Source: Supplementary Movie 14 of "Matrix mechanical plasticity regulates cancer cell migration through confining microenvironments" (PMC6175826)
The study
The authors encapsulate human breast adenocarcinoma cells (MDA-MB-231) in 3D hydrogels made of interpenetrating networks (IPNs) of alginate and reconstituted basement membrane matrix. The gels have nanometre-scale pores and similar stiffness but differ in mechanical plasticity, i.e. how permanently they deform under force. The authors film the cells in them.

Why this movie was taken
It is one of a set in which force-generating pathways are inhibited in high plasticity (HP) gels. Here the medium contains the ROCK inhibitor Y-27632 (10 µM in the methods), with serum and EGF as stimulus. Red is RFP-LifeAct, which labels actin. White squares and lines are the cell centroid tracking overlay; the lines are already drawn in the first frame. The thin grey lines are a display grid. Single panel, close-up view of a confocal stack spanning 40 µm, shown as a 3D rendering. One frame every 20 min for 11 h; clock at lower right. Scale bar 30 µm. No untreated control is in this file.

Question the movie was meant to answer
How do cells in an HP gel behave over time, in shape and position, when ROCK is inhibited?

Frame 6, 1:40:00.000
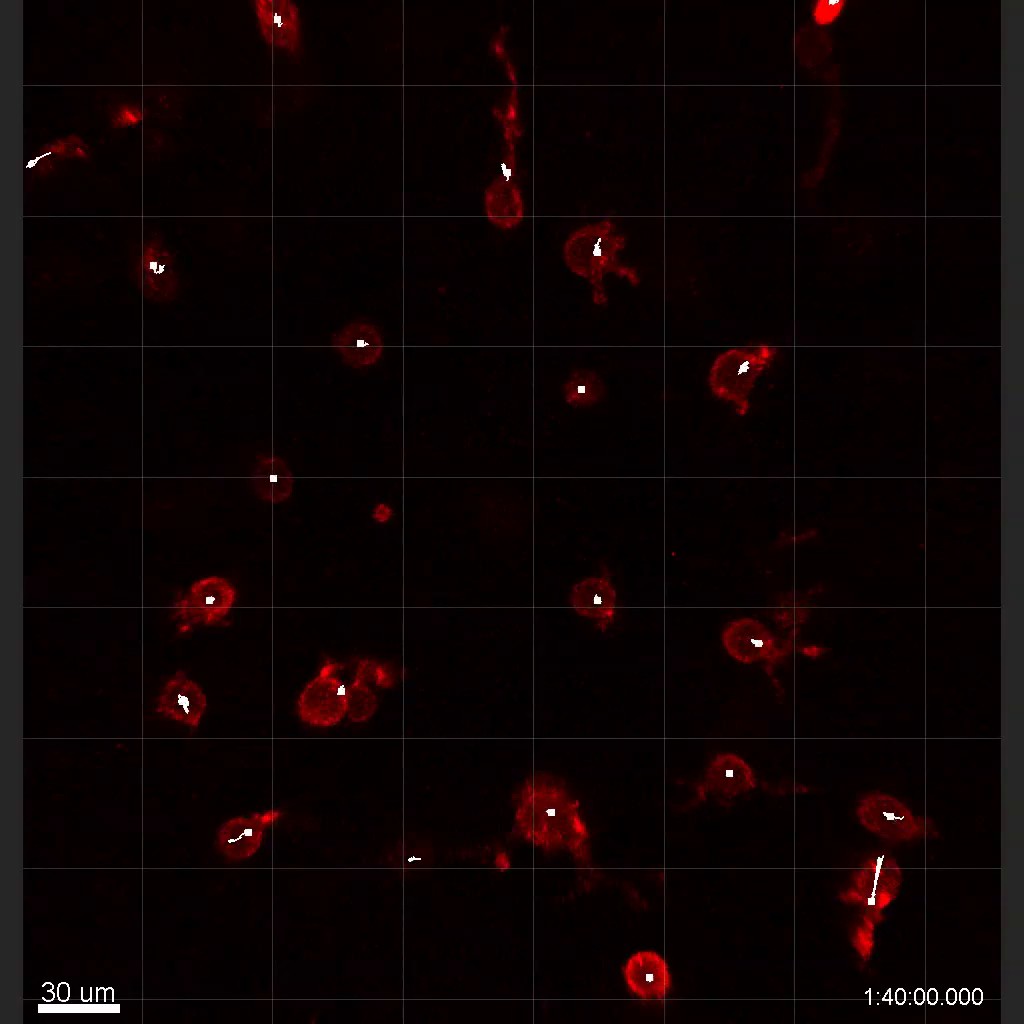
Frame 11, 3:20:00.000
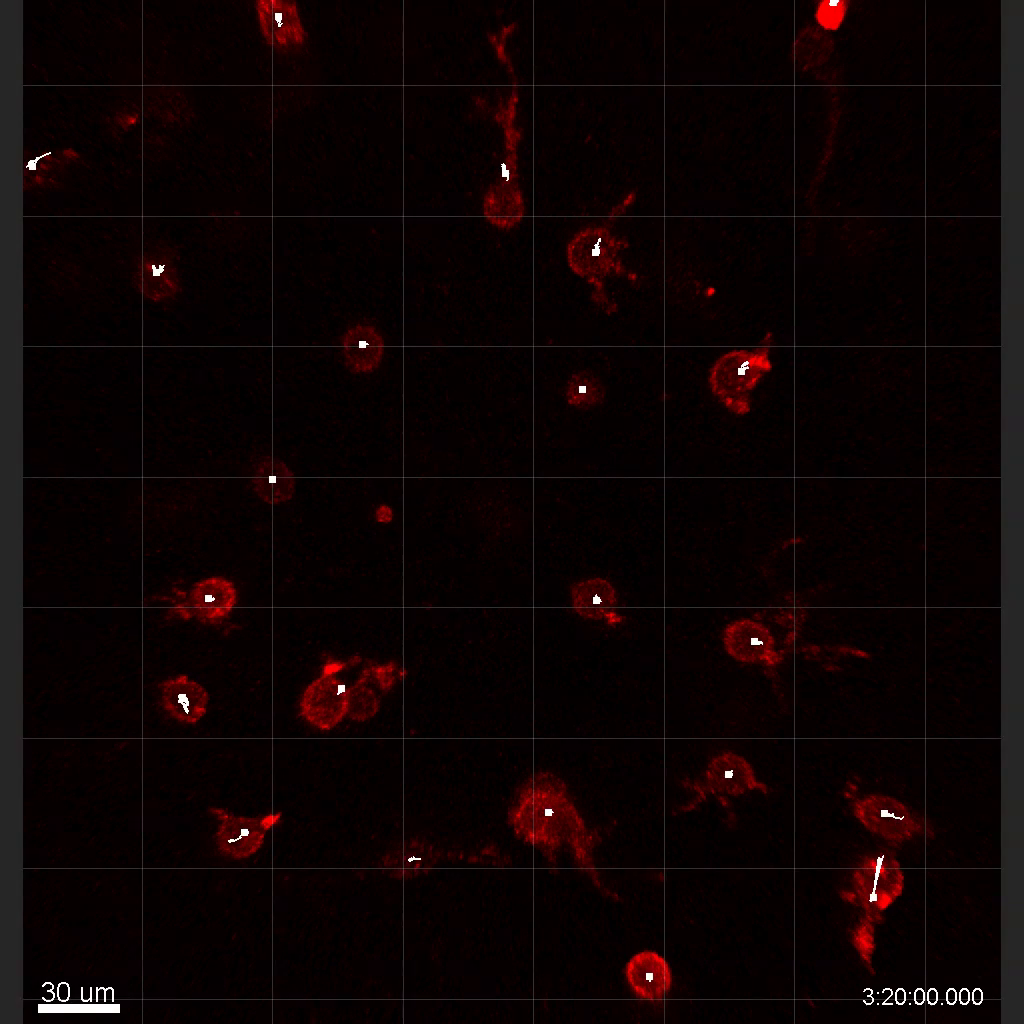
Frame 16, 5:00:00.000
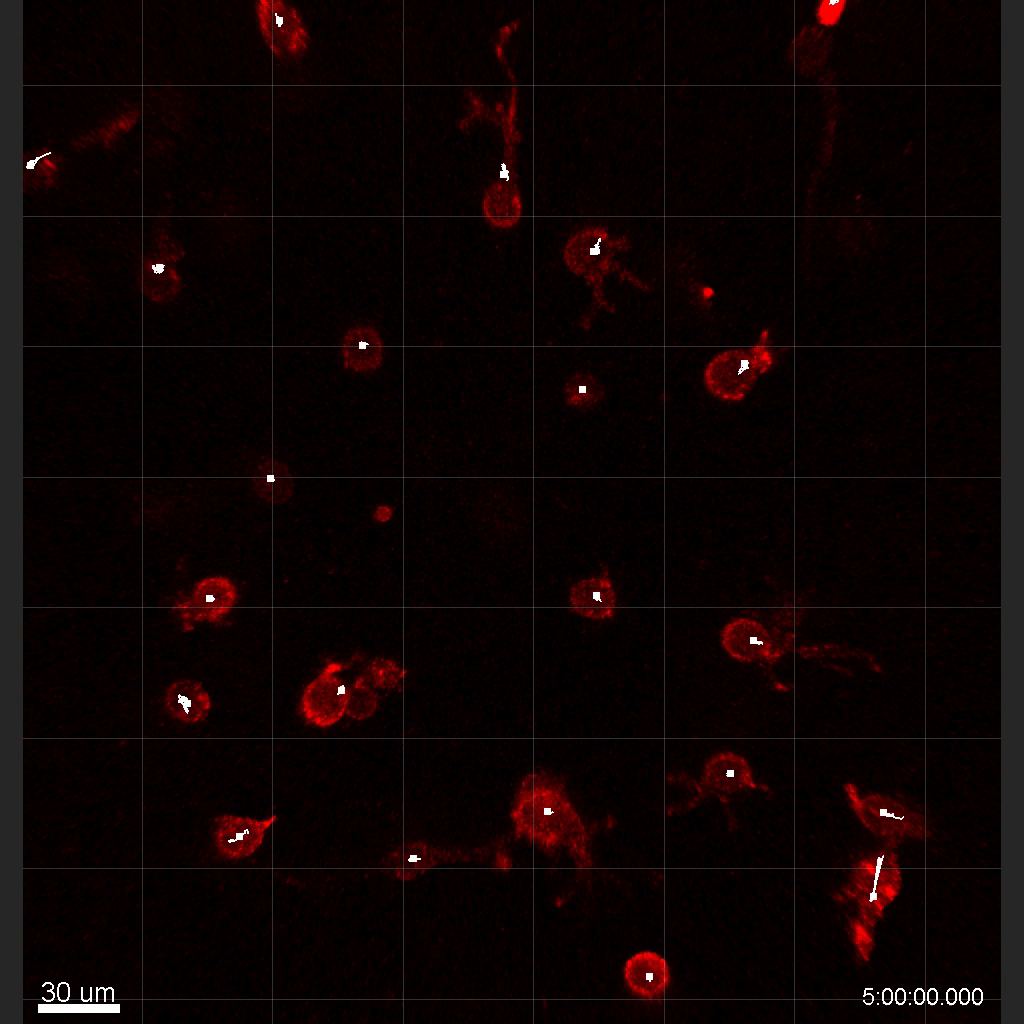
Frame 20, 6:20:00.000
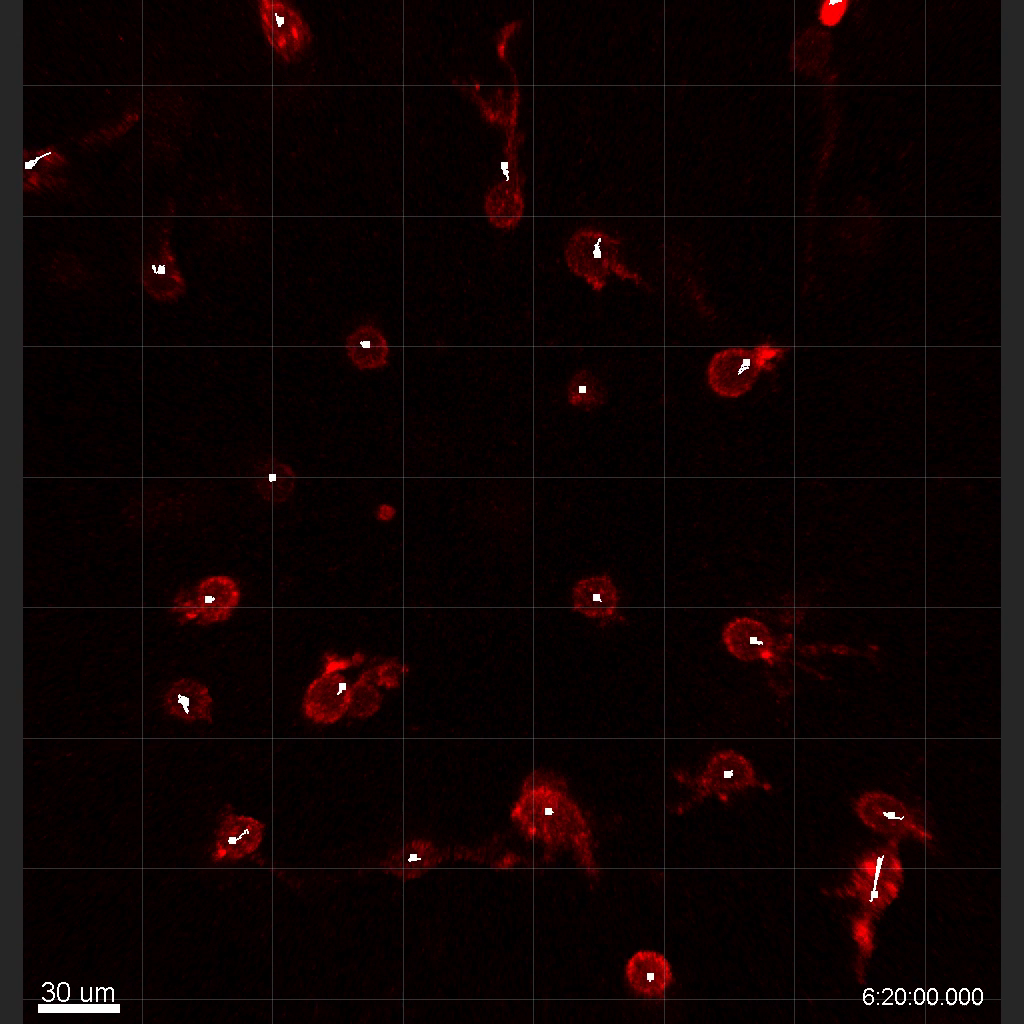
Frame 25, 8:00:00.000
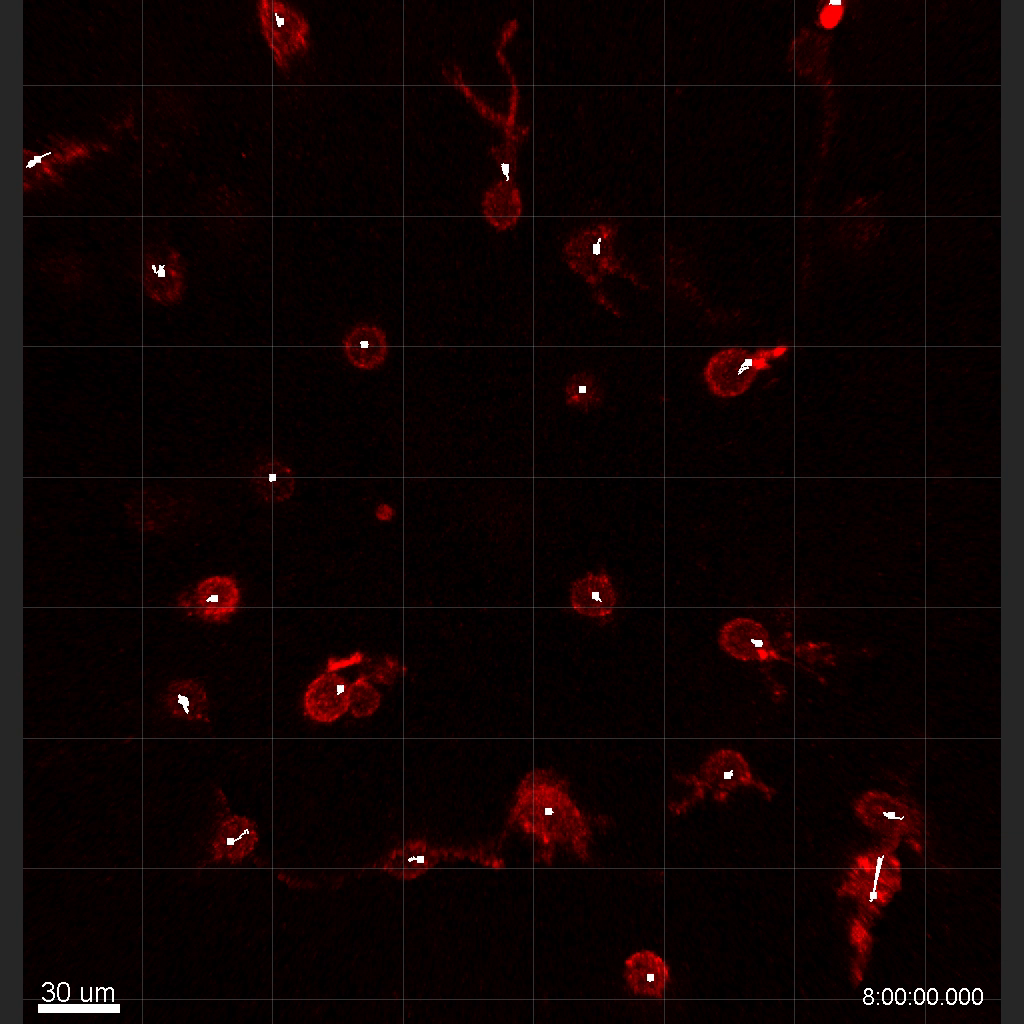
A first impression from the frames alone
Actin vanishes from the middle of a process, survives at the tip and refills inward. Seen: LifeAct clears from the middle of the process while a spot stays or reappears near the tip about 40 µm out (around 0:40, 3:20 and 10:00-10:40). After 3:20 the signal spreads from the tip toward the body until the process is continuous by about 5:20. Established: in ordinary retraction the tip comes back toward the body. Inference: an anchored tip with its own actin nucleation on a thin membrane tether would explain this, and weak contractility may leave the anchor unreleased. A shed fragment later recontacted by the cell, or a process moving in depth, also fits.

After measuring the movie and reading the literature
Actin "tip" may belong to a second cell
An actin spot that seemed to refill one cancer cell's arm from its far end lies beside a faint second cell, so the likeliest but unproven story is two neighbouring cells whose arms grow, shrink and sometimes overlap.

The deciding test cannot be run: no depth sections or membrane label show which cell owns the actin patch that the first reader called a tip. What follows rests on one cell in one movie.

Seen: a LifeAct patch about 40 µm along the measured line is cut off from the left-edge cell in three episodes, by a band that falls close to background. In one of two refills, the patch's inner edge advances about 19 µm toward the cell in 140 minutes and merges with it. Bleaching and in-plane drift cannot give this.

Not seen as claimed: the patch does not always survive. It is lost in two of the three episodes. The other refill runs mainly outward from the body, and late in the movie the patch shifts and turns.

The first reader missed a dim, blurred, cell-sized round body just beyond the patch. Up to frame 21 the patch touches or nearly touches it in 16 of 16 separately segmented frames. When the patch vanishes, that body's left margin is what remains, and the next spot begins there. I infer that a second cell near the edge of the stack extends the patch, so backward refilling would be ordinary extension from the other side. Elsewhere in this field a bright spot shows hours before its probable owner becomes visible.

My own check also went against this. From frame 24 the patch touches the dim body in 0 of 7 frames, and in frames 28-30 it is joined to the left cell. Patch and dim body do not change together. Dim bodies are common, and my chance estimate failed its positive control. I therefore lower the two-cell reading to about 55% and leave the one-process reading at about 22%.

The full cycle was seen in none of five other movies, three of them only sampled. In the blebbistatin movie one process has a distal segment two to three times brighter than its middle, and in Movie 11 one isolated patch persists for 3 h. Nothing here can be tied to ROCK.

The source paper already shows actin spots that lengthen into oscillating protrusions in these gels. Its inhibitor figures report migration, shape, displacement and speed, not this episode. Other papers opened in passages do not describe it. What is new is one ambiguous episode. The cause is untested.

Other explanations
1. One process of the left cell, with an actin-poor stretch and local actin assembly toward its end, perhaps on the neighbour (about 22%). For: the segments align, the patch returns to nearly the same place, frames 24-30 show it detached from the dim body and then joined to the left cell. In Movie 16 one process has mid/distal 12.4/31.9 at frame 6 and 14.3/38.8 at frame 33, with no neighbour noticed. Against: distal actin lost twice, end shifts and turns, only 1 of 2 refills is inward. Membrane continuity is untested.

2. One process moving out of the imaged depth or dimmed by rendering (about 12%). For: one dim body's ROI rises 7.9 to 16.1 while the neighbour's falls 17.8 to 12.5 over the movie, consistent with slow depth change. Against: the last gap opens within one 20 min interval (frames 30 to 31), too fast for slow drift. Fast movement of the process in depth is not excluded.

3. Detached fragment recontacted (about 6%). For: isolated in frames 31-33. Against: it vanishes, reappears, grows 19 µm.

4. Compression, bleaching, grid line or saturation (about 5%). Early frames are blocky and a grid line crosses x~142, close to the distal end. Against: signal crosses that line in early frames, amplitudes far exceed background, and bleaching gives no repeated recovery.

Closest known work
Nearest opened: PMC6175826 (source). Same cells and gel, actin spots that elongate into oscillating protrusions. Left as new: only the description of one episode with a separated distal patch, whose owner is unknown.
PMC9982589 (opened in passages): protrusion cycles on suspended fibres; protrusion ends by retracting to the body. Differs: glioma cells, no separated tip seen in the passages.
PMC4848558 (opened in passages): Y-27632 gives long trailing ends in monocytes, and out-of-focus cells appear fuzzy in 3D. Differs: no actin gap or refill in the passages.
PMC7985374 (opened in passages): MDA-MB-231 singles and doublets in channels. Differs: no separated tip in the passages.
PMC5372798, PMC4805541, PMC5741660 (not opened, abstracts): actin waves from soma to neurite tip, opposite to the claimed direction.
PMC8786978 (not opened, abstract): invadopodia protrusion-retraction model.

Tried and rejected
Frame-difference correlation of patch and dim body: no link. Ownership by distance: supports two cells early (16 of 16 frames), not late (0 of 7 touching). Its distance to the left cell was obtained in only 5 frames, so the printed counts for the left cell are not used. Chance test for dim bodies: its detector listed 23 objects but missed the body in question, so it fails its positive control; 8% is only a lower guide. Movie 11 kymograph: uninformative, too dim or misplaced; only frames used. Isolated-spot detector: found the target but also many dim outlines; not used to compare conditions. ROCK specificity: not testable from one cell; dropped.

